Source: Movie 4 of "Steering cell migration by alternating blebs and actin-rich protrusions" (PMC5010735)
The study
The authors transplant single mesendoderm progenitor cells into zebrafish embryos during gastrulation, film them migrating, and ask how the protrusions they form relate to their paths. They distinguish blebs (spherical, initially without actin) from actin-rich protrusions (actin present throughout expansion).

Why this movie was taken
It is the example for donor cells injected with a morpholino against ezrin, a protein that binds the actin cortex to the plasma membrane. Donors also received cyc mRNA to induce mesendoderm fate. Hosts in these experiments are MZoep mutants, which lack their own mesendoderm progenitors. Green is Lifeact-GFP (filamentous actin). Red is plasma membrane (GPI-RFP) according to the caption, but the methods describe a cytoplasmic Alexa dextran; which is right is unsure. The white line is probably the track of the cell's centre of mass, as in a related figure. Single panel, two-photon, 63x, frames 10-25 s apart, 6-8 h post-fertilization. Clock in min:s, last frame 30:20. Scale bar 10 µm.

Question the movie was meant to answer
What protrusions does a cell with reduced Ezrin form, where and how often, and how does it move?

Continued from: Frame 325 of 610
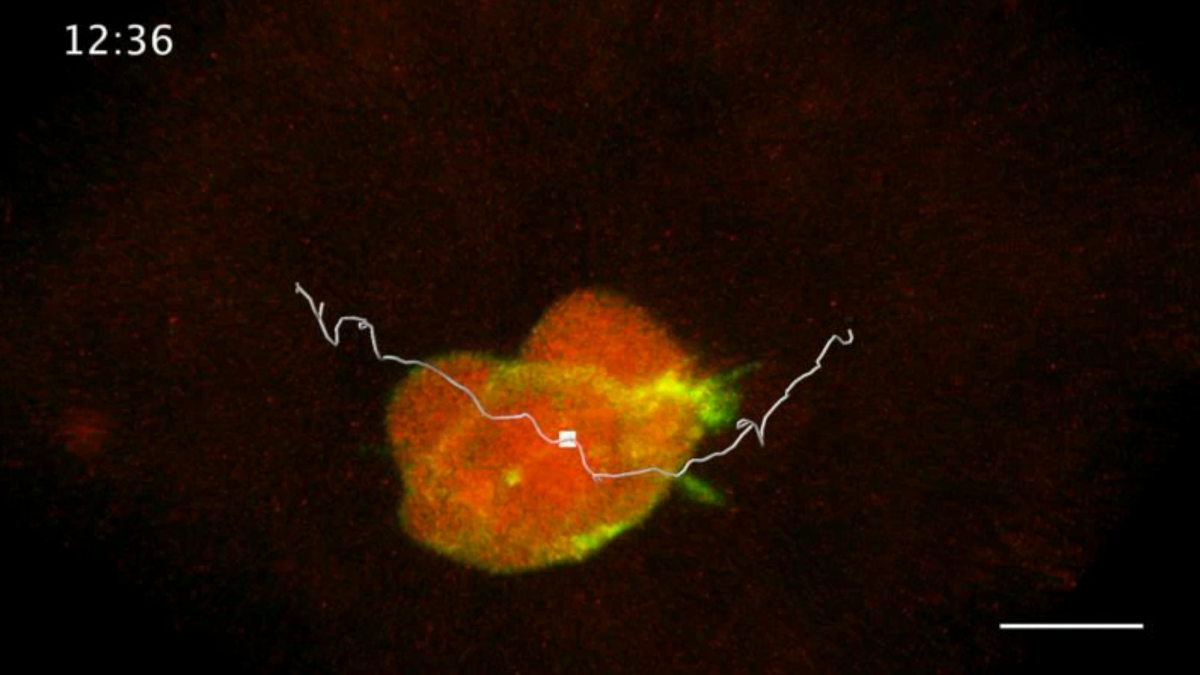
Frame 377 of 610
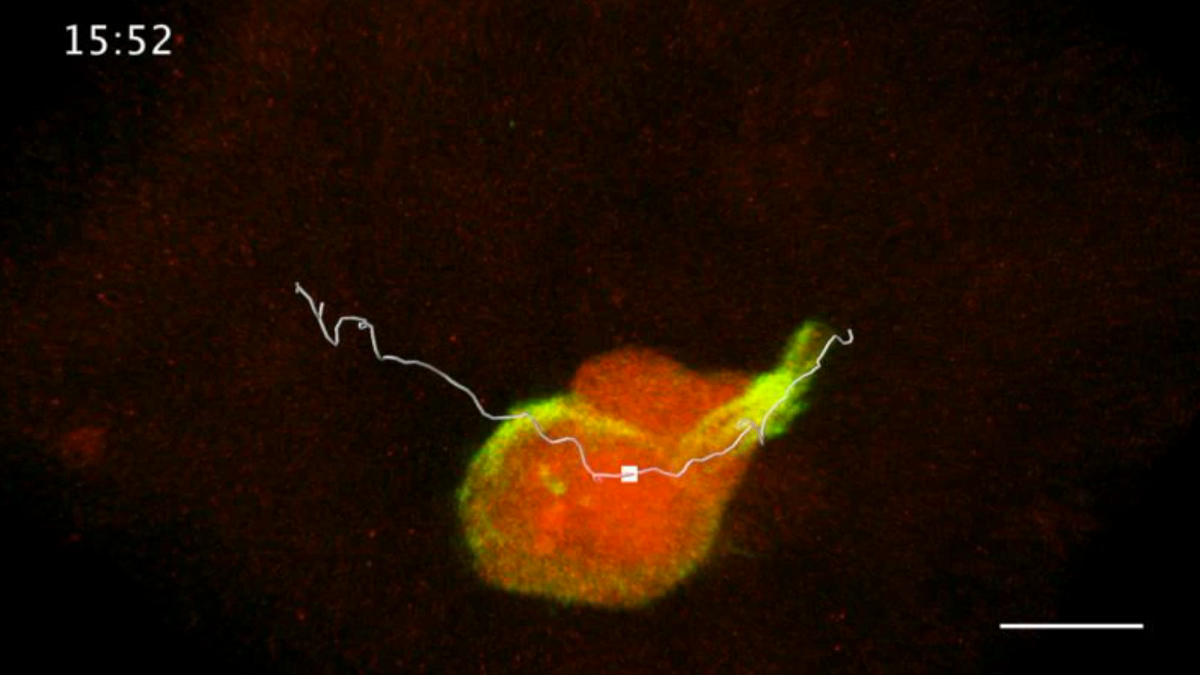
The Ezrin-depleted cell now pairs a long, stable actin-rich protrusion with blebs that appear in turn around its body. The large bleb behind the front gains an actin rim within 28 s and is absorbed into a smooth flank by 13:32. As the actin-poor rear regains actin, a bare bulge opens on the opposite flank at 13:46 and widens along it by 14:14. Another starts at the rear at 14:28 and spreads onto the first flank by 15:10; as Lifeact-GFP lines that site by 15:24, bare membrane opens farther forward, at the base of the protrusion. This order fits detachment creeping forward ahead of a rebuilding cortex, though separate blebs would look alike.

Meanwhile the front narrows into a process about 12 µm long, its tip gaining about 7 µm. It is dense with filamentous actin throughout, so polymerization probably drives it.

The centre advances about 4 µm by 14:14, barely moves until 15:24, then gains about 2 µm in 28 s as the bare bleb at the process base swells and the rear edge draws forward under denser actin. Rear contraction pushing cytoplasm forward would fit, as would traction through the process; the bleb's own volume could also shift the centre.

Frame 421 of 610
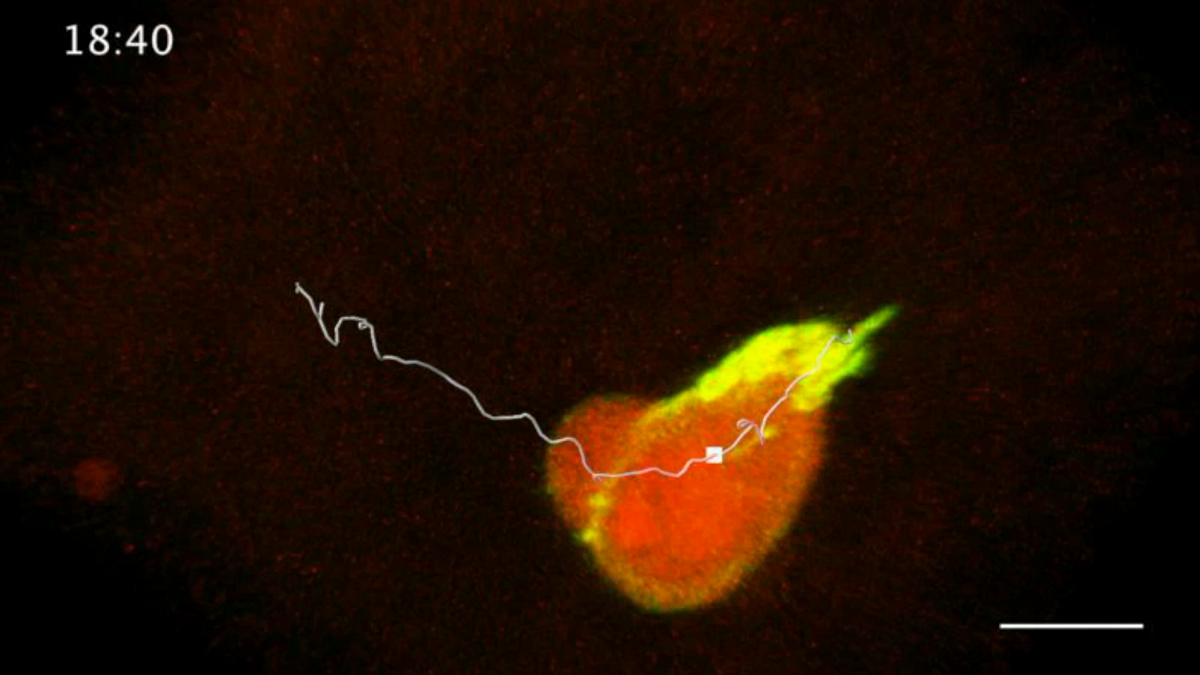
The Ezrin-depleted cell now draws its body up into the actin-rich process that had run ahead of it. The narrow neck widens and Lifeact-GFP brightens into a dense, spiked cap by 16:48, while the tip gains only about 5 µm. The centre advances about 6 µm fairly steadily, including from 16:48 to 17:16, when no large bare bleb is visible. This favours traction through the process, or rear contraction, over bleb expansion as the main drive, though neither force is measured.

Blebbing continues on the flank. The earlier bleb gains an actin rim by 16:20 and is smoothed in by 16:48. A new bare bulge beside the cap at 17:30 spreads rearward along the flank by 17:58, above an actin band. By 18:40 dense actin lines its front part, and an actin-poor bulge sits at the rear. Detachment may have travelled around the cell, as in the circling blebs of other embryonic cells, but a separate rear bleb is possible.

The rear, angular and actin-bright until 17:58, then rounds up, perhaps after releasing an attachment.

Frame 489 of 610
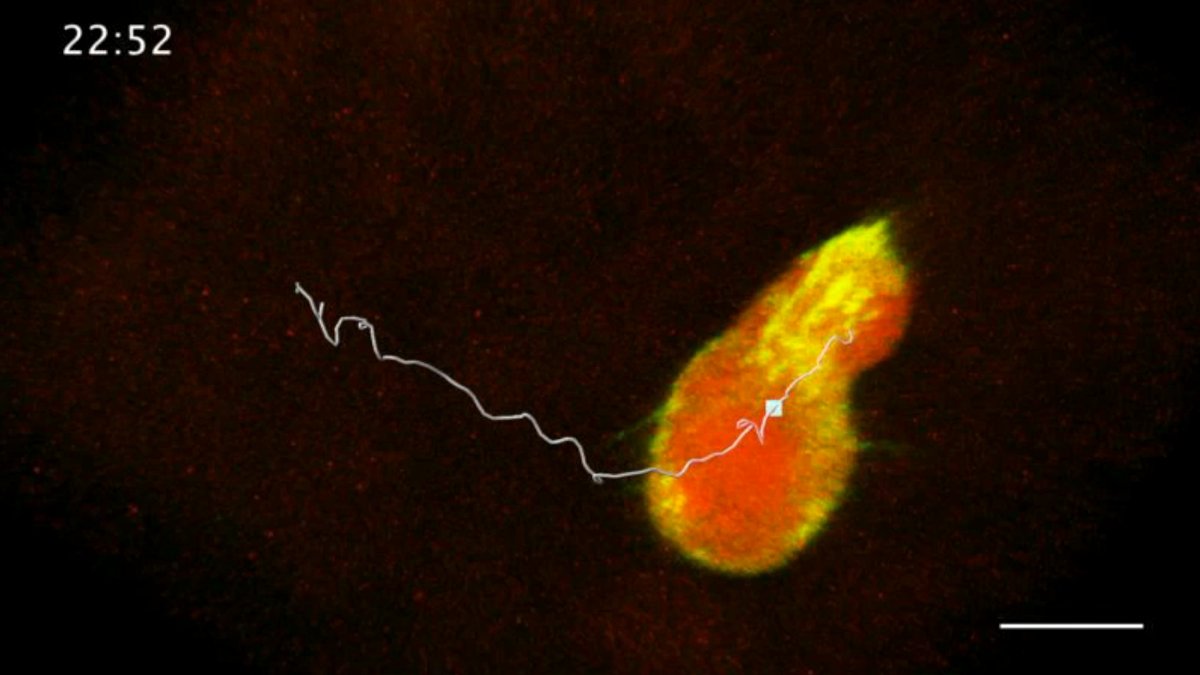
The Ezrin-depleted cell mostly stalls while a bleb zone travels around it, then advances as its front refills. Its centre gains about 2.5 µm by 19:22, loiters and drifts back until 22:10, then moves about 2.5 µm forward in 42 s.

After the rear bleb gains actin, actin-poor bulges appear in order beside the front (19:08), along the same flank (20:04), at the rear corner (20:46), across the rear (21:14) and on the far flank (21:42), with actin lining the sites left behind. This strengthens the case for a circling bleb, with detachment spreading ahead and cortex rebuilding behind, though separate blebs could look alike at this sampling. A second starts beside the front at 20:46 and reaches between the spikes by 21:14 before that front regains actin.

Two Lifeact-GFP-rich spikes mark the front at 20:46, yet the tip gains little from 20:04 to 22:10, so polymerization alone does not ensure advance. At 22:10 a third bare bleb opens at the base of the narrowed front, lasting until 22:38. By 22:52 the front has widened, the tip has gained about 3 µm, a bare bulge sits on its other side, and the rear has drawn in. Rear contraction pushing cytoplasm forward could explain this, as could traction; blebs may help fill the front.

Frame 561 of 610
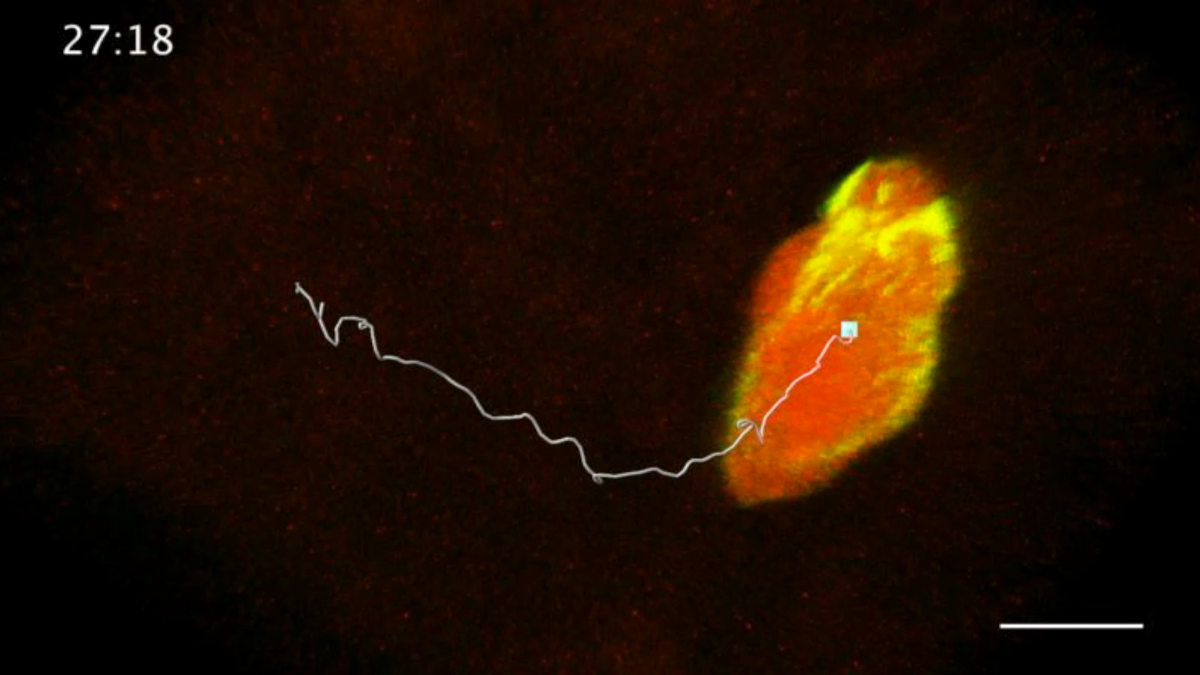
The Ezrin-depleted cell advances about 7 µm by 26:08, then slows to about 1 µm in the last 70 s, while blebs switch sides around its actin-rich front. The bleb beside the front gains an actin rim by 23:34. Actin-poor bulges then appear at the rear (23:34, again by 24:44), over the same flank (24:16), beside the front on the opposite side (25:12) and back on the first flank (26:22). Most sites are later lined with Lifeact-GFP, so cortex rebuilding remains efficient.

The streaked actin process lengthens until 24:58, probably by polymerization. The bleb of 25:12 then expands alongside it nearly to its tip by 25:54, and by 26:36 dense actin lines that margin while the front has broadened and turned toward it. A bleb may thus help redirect the actin-rich front as well as widen it, though turning could also have come first. A bare bulge at the tip at 27:04 already has dense actin along one edge by 27:18, when another opens just behind the front.

Thin lateral threads stay in place until 24:16 as the body slides past and are gone by 24:58, suggesting attachments to surroundings that were released.

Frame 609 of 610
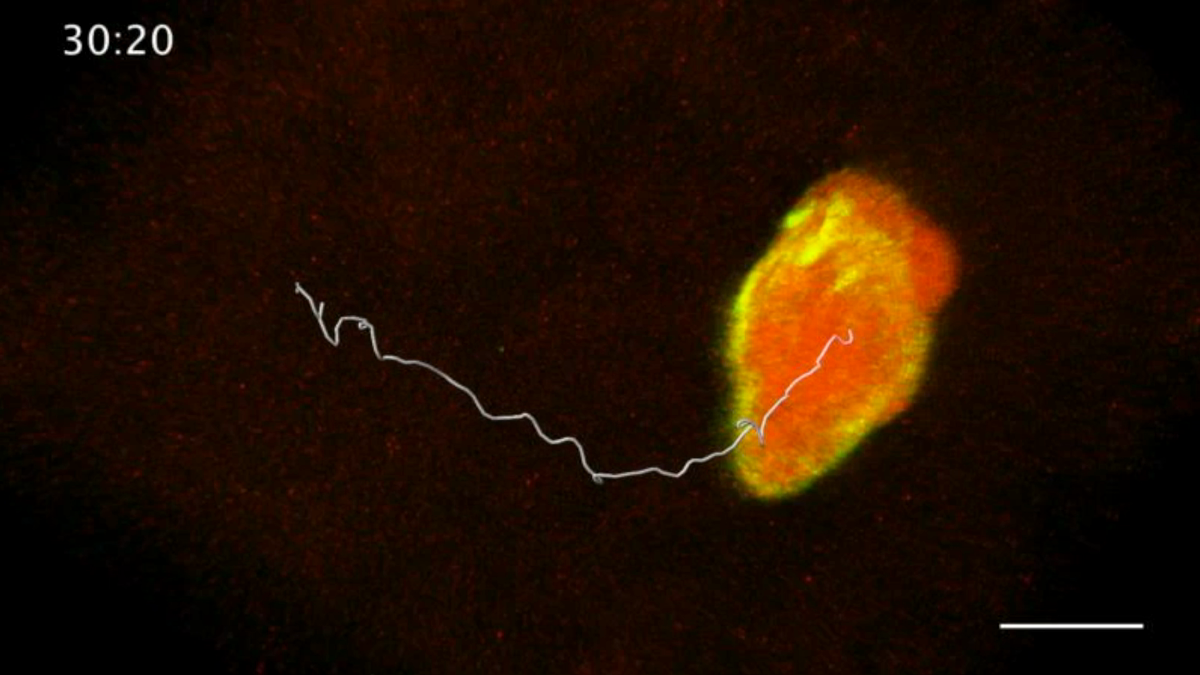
The Ezrin-depleted cell stops making net progress as blebs break out all around it, and its actin-rich front then weakens. The tip bleb fills with dense Lifeact-GFP by 27:46 and becomes a dense, spiked cap by 28:14. By then a bare bleb about 9 µm wide pushes out backward, its base crossed by an actin band. By 28:42 its rim is lined, while another bleb swells beside the front. A second rear bleb at 29:10 is gone by 29:52, leaving a tapered, actin-lined rear, as bare bulges appear on both flanks. By 30:20 actin-poor bleb caps the front, perhaps having spread forward along one flank, and only streaks of dense actin remain behind it.

The front's dense actin shrinks only after 28:14, to about a third by 30:20, whereas the cell is already making no headway while the cap is dense. A weakening front therefore did not start the stall, though it may prolong it; rear blebs diverting cytoplasm backward could contribute. The track marker disappears after 27:18, so the stall is judged from the cell outline. Overall, blebbing here coexists with polymerization and directed movement, but showing enhancement needs control cells.

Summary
A mesendoderm cell's contractile actomyosin cortex pressurizes its cytoplasm. Where the membrane detaches, a bleb inflates; where filaments polymerize against it, an actin-rich protrusion grows. This Ezrin-depleted cell did both throughout.

From 00:00 to about 04:40 it blebbed around much of its perimeter and advanced only 5 µm. An actin-rich, spiked front then persisted (06:18–07:56), and the cell polarized and sped up to nearly 3 µm/min by 09:48. Blebs kept appearing on the flanks and rear, most regaining Lifeact-GFP within about 30–60 s. From 12:36 to 15:24 the front extended a long actin-dense process; the body then moved up into it by 18:40. A bleb zone travelling from the front around the rear (19:08–21:42) accompanied a stall, followed by renewed advance to 26:08. Progress then slowed and stopped as blebs formed all around; the front's actin weakened only after 28:14. The track spans about 40 µm net by 27:18, roughly 1.4 µm/min, along a path twice as long; traction, rear contraction and blebs could all have contributed. The cell's projected area also fell by about a third by 15 min while both markers brightened, so it probably became thicker in depth.

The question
Partly answered. The Ezrin-depleted cell forms both blebs and actin-rich protrusions. Actin-poor bulges appear at the front, flanks and rear (frames 121, 197, 325, 421, 609); an actin-poor stretch of margin was detected in about three quarters of images and was rarely absent for more than a minute, though brief blebs could be missed. Actin-rich spikes and processes concentrate at the front (frames 249, 377, 421). The cell migrates directionally but unevenly, with early turns and slow periods at about 14:14–15:24, 19:22–22:10 and after 26:08. Widespread blebbing accompanies several slow periods, but cause is not shown. The control cell in the paper's Movie 2 also makes actin-poor bulges with actin at their base, but its outline is strongly lobed less often (about 11% of sampled images against 36% here). One cell of each cannot show that blebbing is enhanced, that Ezrin loss is responsible, or that the path is less straight. In other work, ERM-deficient mesendoderm progenitors did bleb more, and transplanted ones had lower persistence and net speed with unchanged instantaneous speed (PMC2994655).

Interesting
1. Blebs may circle the cell. Bare zones moved along the margin with actin lining the sites behind, in both directions, at 00:42–01:24, 02:06–02:48, 06:32–07:28, 14:28–15:38, 17:30–18:40 and, farthest, from the front around the rear to the far flank at 19:08–21:42. Detachment could spread ahead of a rebuilding cortex. Fairly sure of the order, unsure of the mechanism; separate neighbouring blebs could look similar. Imaging every 1–2 s in 3D with a true membrane marker would test it.

2. Blebs may become the front. The bulge that began at 25:12 and reached the tip by 25:54 was followed by dense actin and a turn toward it by 26:36; the tip bleb of 27:04 became a spiked cap by 28:14. Blebs could seed polymerization. Moderately sure of the sequence, unsure of cause. Inducing blebs by local cortex ablation, with or without Arp2/3 inhibition, would test it.

3. Cortex rebuilding is quick despite Ezrin knockdown. Residual Ezrin, or its relatives radixin and moesin, might suffice, or reassembly may need little Ezrin. Fairly sure of the recovery, unsure why. Comparing recovery times in control, morphant, rescued and multiply depleted cells would test this.

